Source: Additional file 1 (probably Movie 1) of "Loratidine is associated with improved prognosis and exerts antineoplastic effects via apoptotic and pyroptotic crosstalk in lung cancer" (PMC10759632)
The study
The authors ask whether loratadine, a common antihistamine, affects lung cancer. They combine patient records with tests on cultured human lung cancer cell lines and mouse tumour models.

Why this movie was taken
It is one of six live-imaging movies of scratch wound assays, used as a functional test of cell migration and cell status. By file order it should show A549 cells (movies 1 and 2; the later ones are PC9 and HCC827), but no label in the frames confirms this. Each line was compared with and without loratadine, probably at a moderate dose (about the IC50) against a DMSO solvent control; which condition this file shows is not stated. Single panel, transmitted light, no fluorescent marker. A cell-free gap runs vertically between two cell sheets. The printed clock runs from 0:00:00 to 72:00:46 (h:min:s); the frame interval is not given. Scale bar 1000 µm.

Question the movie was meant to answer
How do the cells at the two edges behave over 72 h, does the gap width change, and does the state of the cells change?

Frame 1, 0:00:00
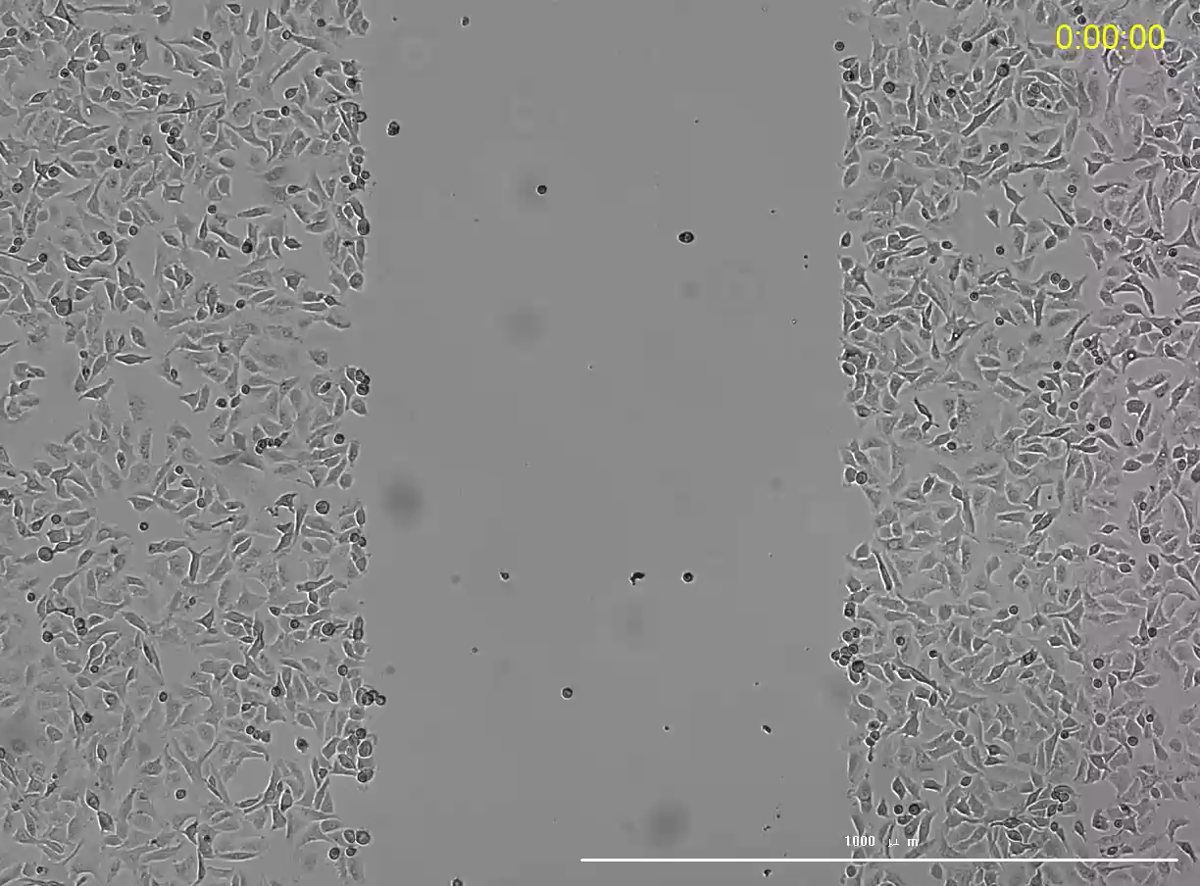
Two sheets of human lung adenocarcinoma cells, probably A549, face each other across bare substrate about 800 µm wide, and the experiment asks whether they can reoccupy it. In epithelial-type cells like these, losing neighbours on one side frees the border cells from contact inhibition. Rac- and Arp2/3-driven actin assembly then pushes lamellipodia into the open space, integrin adhesions grip the substrate, and myosin pulls the rear forward, while cells behind follow and divide. Over 72 h closure would therefore combine migration and proliferation, less any cell loss, and a drug could act on any of these.

At time zero the borders have not yet responded: both are nearly straight, with no cells fanning into the gap. Many border cells are rounded and compact, sometimes clustered, probably from recent disturbance or incomplete spreading. Behind them, most cells are attached and spread, as polygons or spindles, so the population looks largely viable. The sheets are not confluent; cell-free patches remain inside them, so cells also have room to move and divide away from the wound. The scattered round, dark cells could be mitotic, loosely attached or dying, which a single unlabelled frame cannot separate. The few isolated bodies in the gap are probably dislodged cells and fragments. Nothing here reveals whether loratadine is present.

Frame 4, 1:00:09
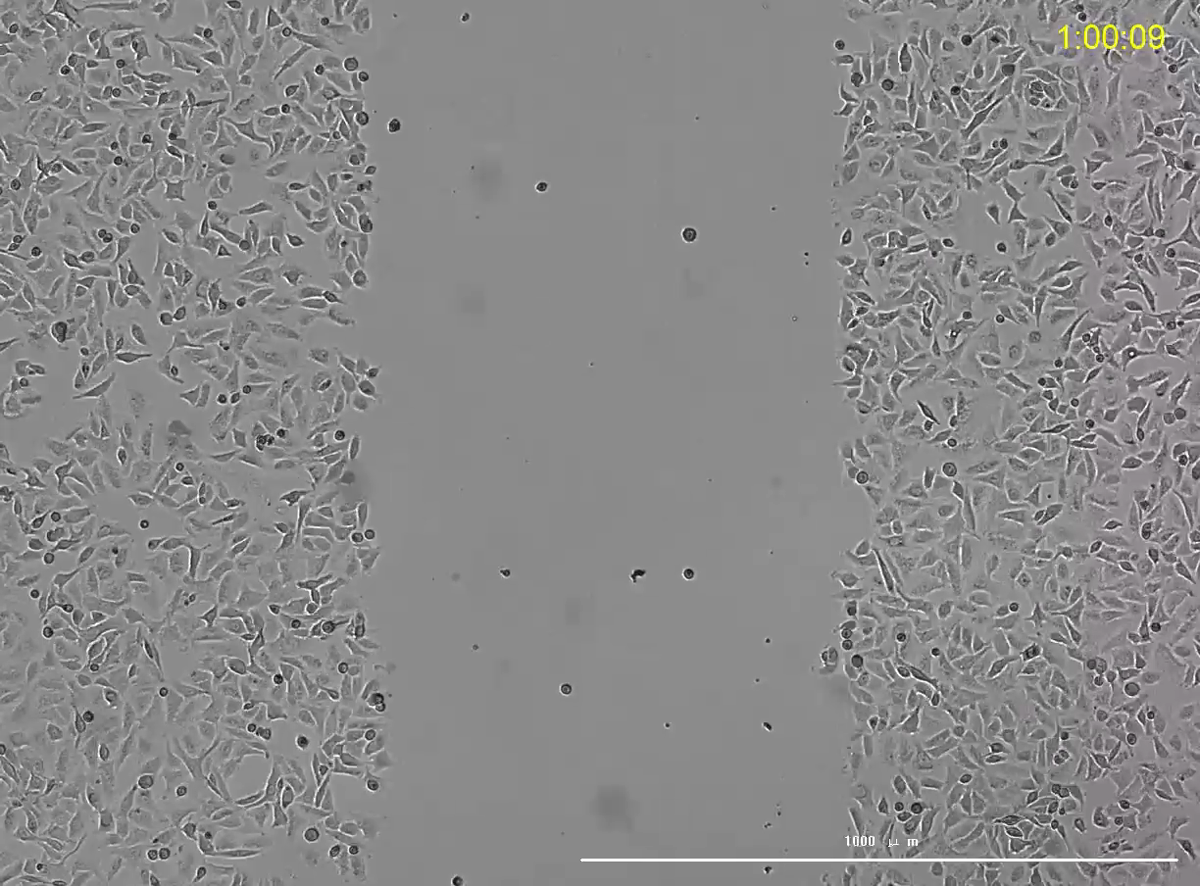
The border cells are beginning to respond, mostly by spreading. Several cells that were rounded and clustered along both margins have flattened into polygons or pointed shapes, some with thin edges reaching onto the bare substrate. Each front has moved only about 10–20 µm in places, roughly a cell width or less, and the gap is still close to 800 µm. That fits new integrin adhesions and actin-driven protrusion at the freed side, with little locomotion of whole cells yet. It also supports the earlier guess that many compact border cells were disturbed or incompletely spread rather than dying, although some clusters remain round.

Behind the margins, most cells keep their neighbours and positions, so the sheets are not yet moving in as a body. A few interior cells have rounded or flattened, possibly entering or leaving mitosis, but one hour is too short for division to matter to closure. The isolated bodies in the gap have not spread, so they are not seeding it.

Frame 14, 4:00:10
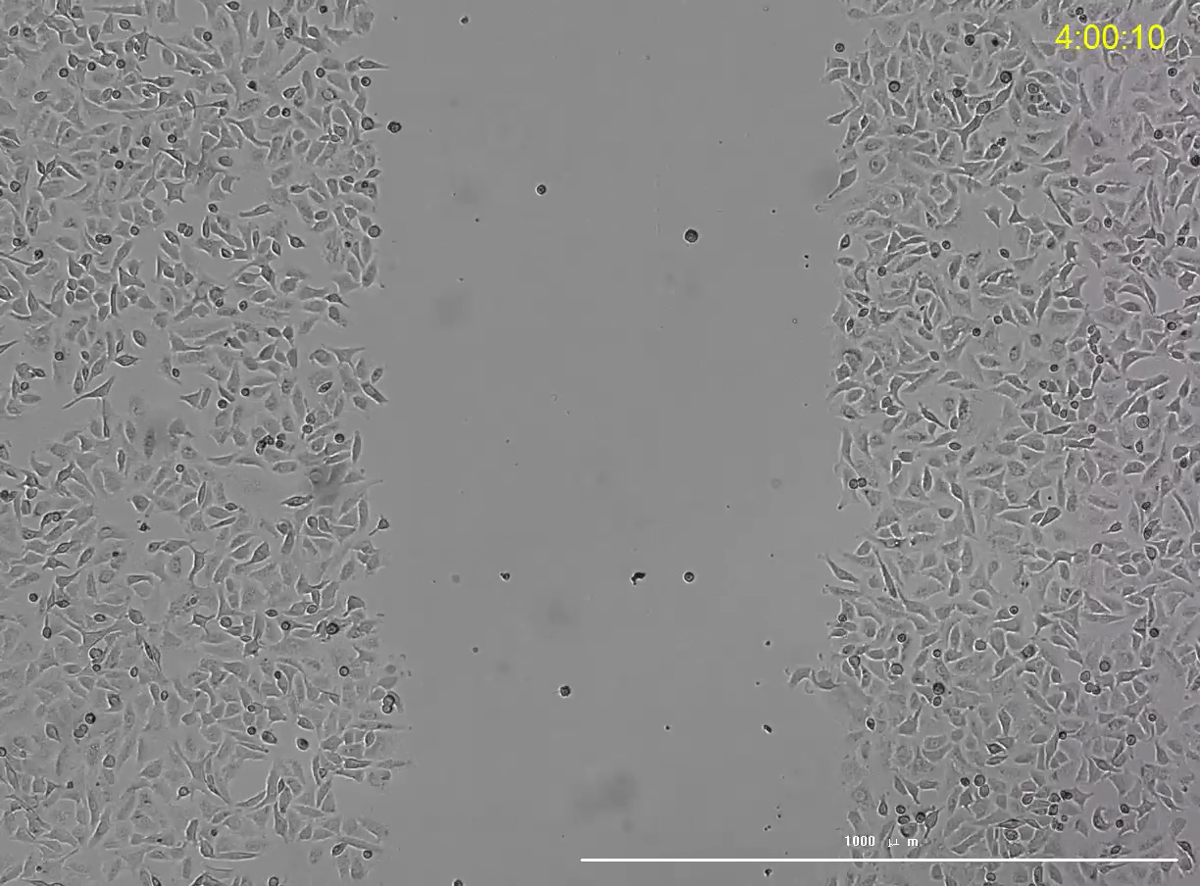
The border cells have gone from spreading in place to slow crawling, mostly as individuals. The gap narrows to roughly 755 µm, so each front gains about 4 µm per hour on average. The advance is uneven: a rounded cluster on one margin flattened by about 2 h and now reaches some 60 µm ahead of its neighbours, while border cells opposite extend pointed protrusions. Such ragged fronts fit weak cell–cell coupling, with each cell driving its own actin protrusion and adhesion. This strengthens the view that compact border cells were incompletely spread, although a focus change slightly exaggerates the flattening.

Behind the wound, a few cells are probably dividing. Large round cells appear at 2 or 3 h and are gone an hour later, in one case with smaller cells in their place. That fits mitotic rounding better than death, so at least part of the population is still cycling. The sheets remain largely attached, and the isolated bodies in the gap stay unspread.

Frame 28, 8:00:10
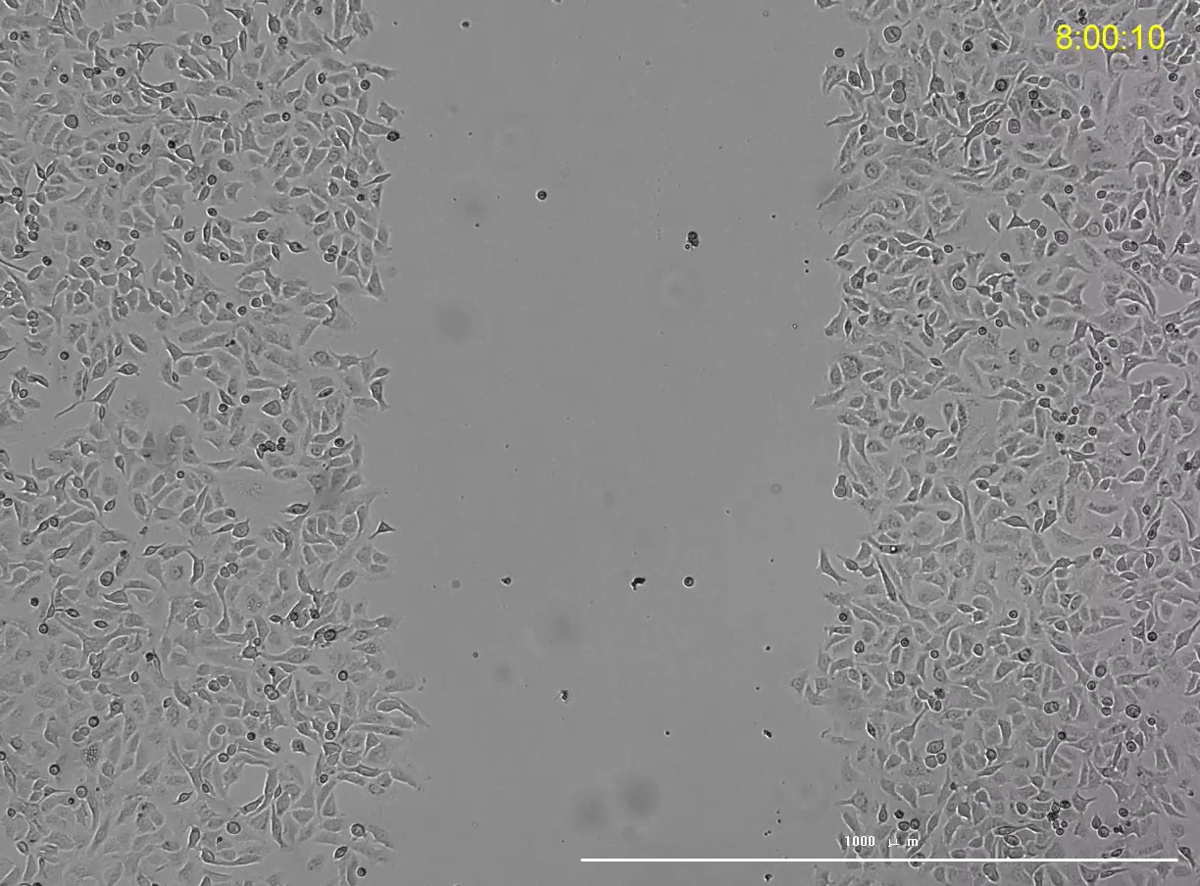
Border cells keep crawling, but slowly: the gap narrows only from about 755 to 745 µm, or 1–2 µm per hour per front. The largest gain is local. On one margin, a crescent-shaped cell beside a rounded pair stretches into a long spindle and reaches about 50 µm further by 6 h, while the pair flattens behind it; its tip then pulls back slightly. The small group that had pushed ahead on the opposite margin stalls. Actin protrusion is therefore active, but probably not sustained or coordinated enough to move the sheets forward.

Division looks clearer than before. Several interior cells appear as paired rounded cells, and at least one pair flattens within an hour or two, as daughters do when they re-adhere after cytokinesis.

In the gap, one smooth round cell turns into a lobed, fragmented cluster by about 6 h, and another shrinks. That suggests apoptosis of unattached cells, perhaps anoikis, and does not reflect on the attached sheets, which remain largely spread. A few flat interior cells look mottled, possibly vacuolated, but this is not specific to a drug effect.

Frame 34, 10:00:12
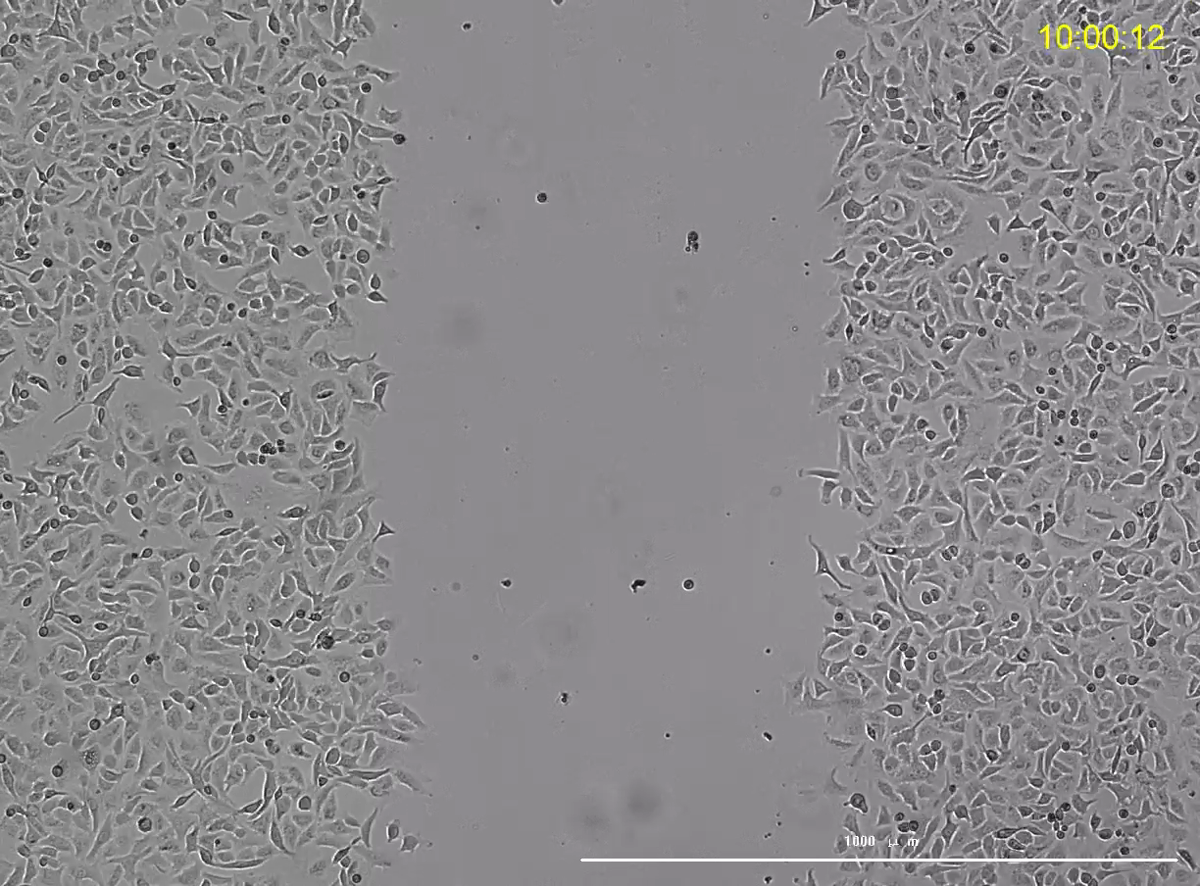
The population is dividing visibly, and division now supplies a leader. On one margin, a spread border cell rounds up by 8 h and is two round cells by 9 h; by 10 h one daughter has stretched into a thin spindle some 50 µm out onto bare substrate, while the other spreads behind it. Within about an hour of cytokinesis, then, a daughter can polarise toward free space, probably because rebuilt actin protrusions meet no neighbour there. A pair on the opposite margin also flattens slightly beyond the front.

In the interior, many round, sharply outlined pairs stand out among the flat cells at 9 h, and several have flattened into adjoining polygons by 10 h. Sharper focus probably makes these pairs more conspicuous, so this is not proof of a mitotic burst.

The gap narrows to roughly 730 µm. A few pointed border cells gain 10–20 µm while most hold their place, so advance still depends on individual cells.

Near the margin, a darkening attached cell rounds and becomes lobed, probably apoptotic blebbing. Such loss now reaches the sheet, but remains isolated and not diagnostic of drug.

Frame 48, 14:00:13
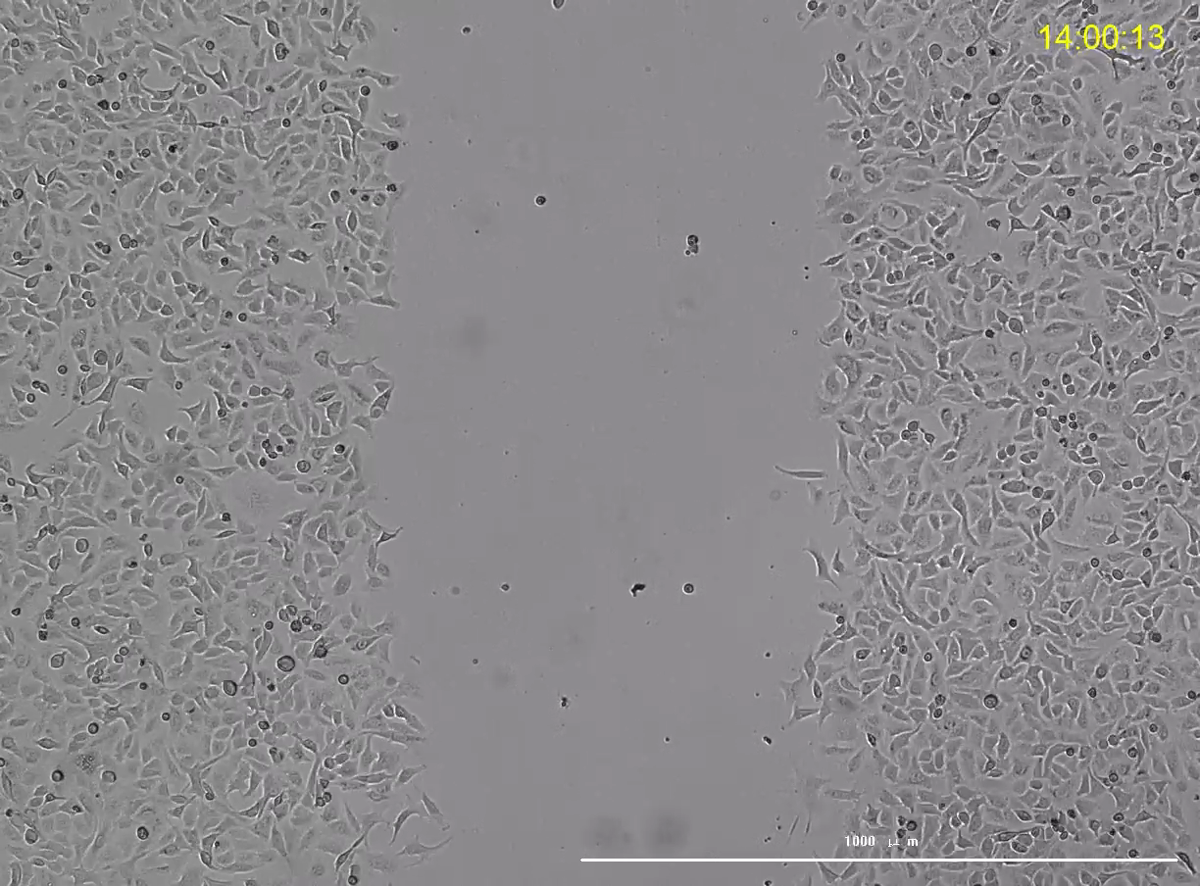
Migration stays slow and individual, while cell division continues in both the margin and the interior. The gap narrows to about 705 µm, so each front gains close to 3 µm per hour. The daughter cell that had stretched onto bare substrate has now brought its body after it. It advances about 40 µm as a narrow spindle and appears to lose contact with its neighbours, consistent with new front adhesions and myosin-driven rear retraction. Cells lower on both margins fan outward, but few neighbours follow, which supports weak coupling.

In one sheet, a thickened spindle-shaped cell rounds into a large, smooth sphere within the last hour, probably entering mitosis. A border cell also rounds near 12 h, and flat cells occupy its place by 14 h, consistent with division at the edge. Clusters of small round cells near that margin could be daughters or dying cells. The sheets remain attached; softer focus partly explains their flatter look.

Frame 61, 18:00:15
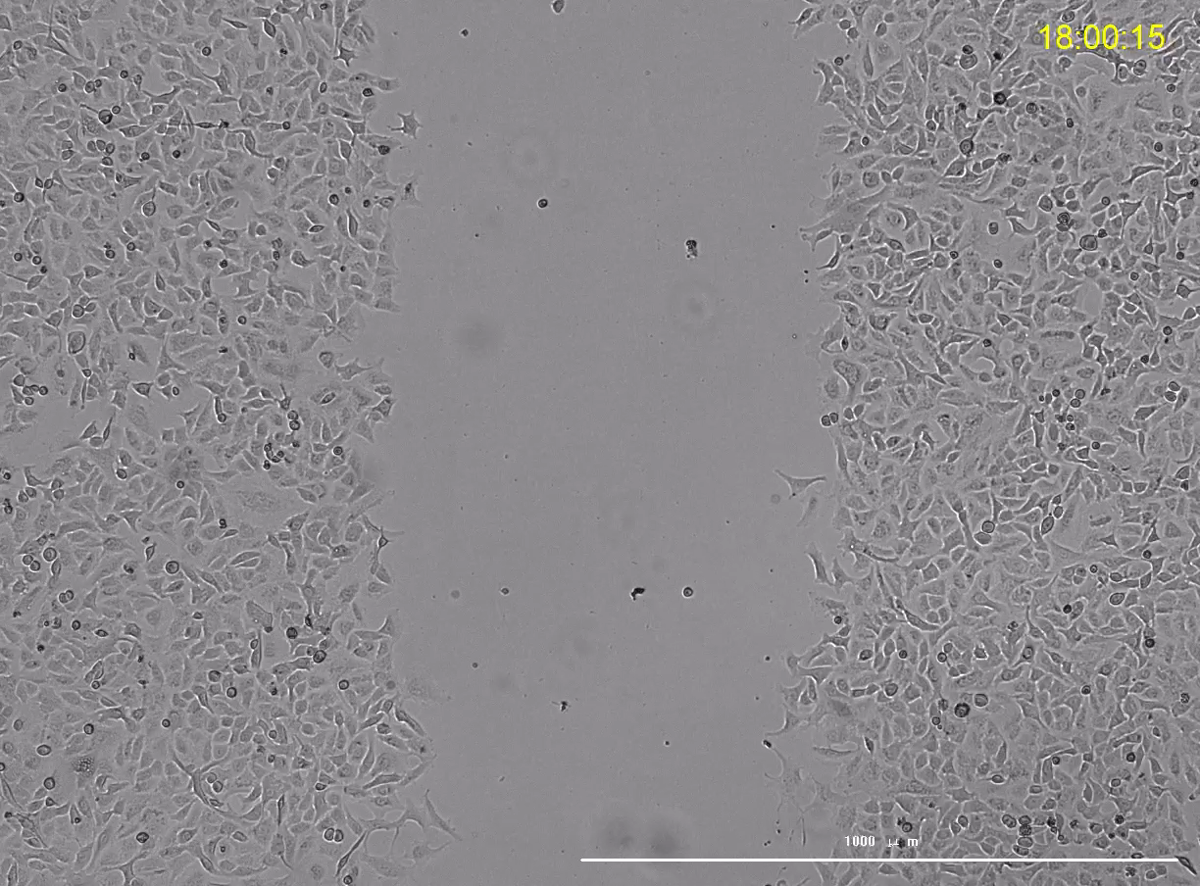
The cells are dividing on both sides while their fronts creep forward. The large sphere seen at 14 h, and another close to it, are each replaced by a pair of smaller round cells within an hour, which confirms mitosis. Several of these daughters appear to have flattened by 18 h, and a new round pair on the opposite margin suggests division at the border.

The gap narrows to about 690 µm, some 2 µm per hour per front. The lone spindle cell ahead of the front stops advancing and spreads into a forked, triangular shape, probably because competing protrusions have replaced one dominant front. Elsewhere, a star-shaped cell separates from its margin by some 20 µm and a border cell opposite spreads into a broad fan, but neighbours do not follow, so weak coupling still fits.

One cluster of small, dark round cells near the wound persists for all four hours, which favours dying or poorly attached cells over fresh daughters. Most of the sheet remains spread.

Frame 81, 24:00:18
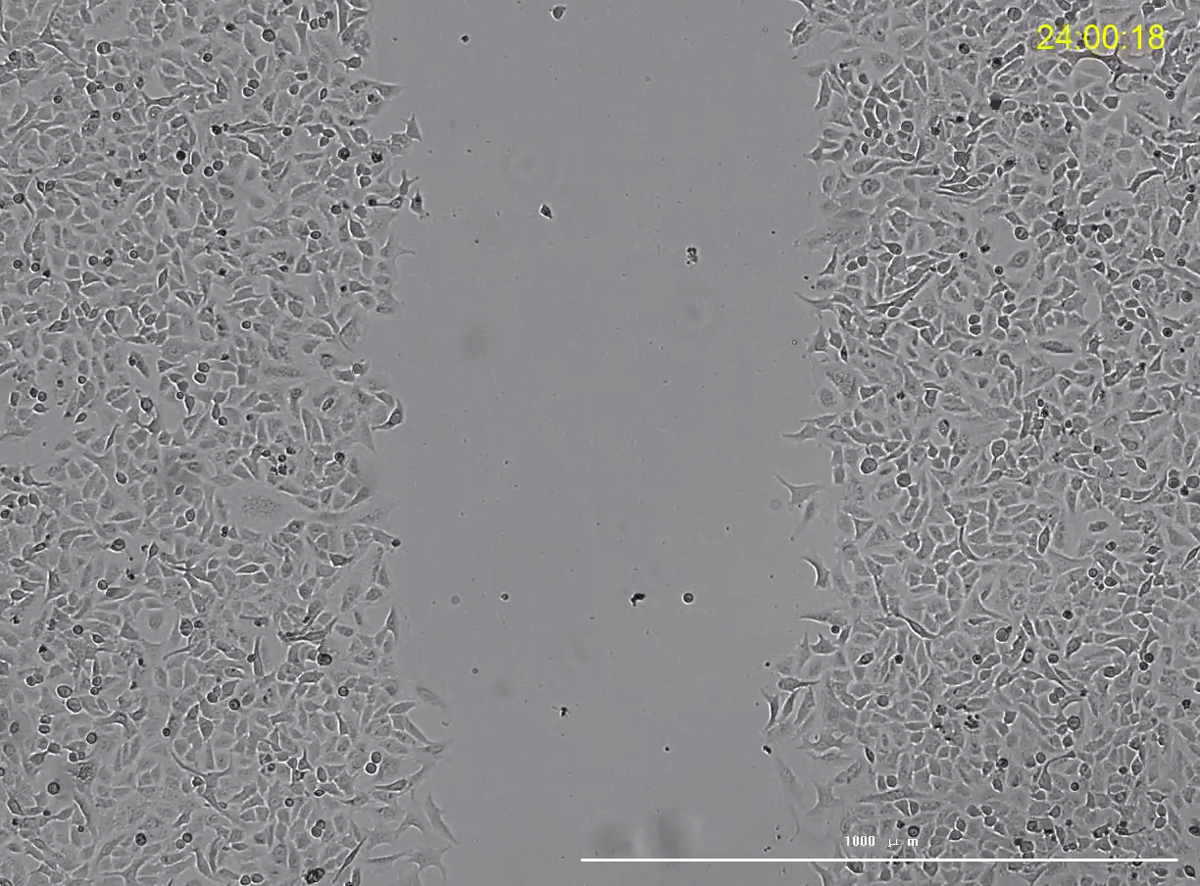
The cells keep filling the sheets by division while the fronts creep forward. Large round cells appear in the interior and are gone an hour or two later, round pairs lie among the flat cells at 24 h, and both sheets look slightly denser, although sharper focus adds to that. The gap is now about 675 µm, so each front gains little more than 1 µm per hour.

Border cells stay active without travelling far. The forked cell ahead of one margin barely shifts, a neighbour opposite spreads a broad, curved lamella, and others send out pointed processes. Protrusion therefore seems to work, while persistent forward traction probably does not.

One pointed border cell rounds by about 20 h and stays small and round for the next four hours, which favours detachment or death over mitosis. The dark cluster near that margin also persists. A very large, flat cell with a granular centre remains attached, perhaps polyploid or vacuolated.

In the gap, one round cell pushes out a blunt stub at about 19 h and stays angular to 24 h, so it is probably a living cell, either starting to attach or blebbing.

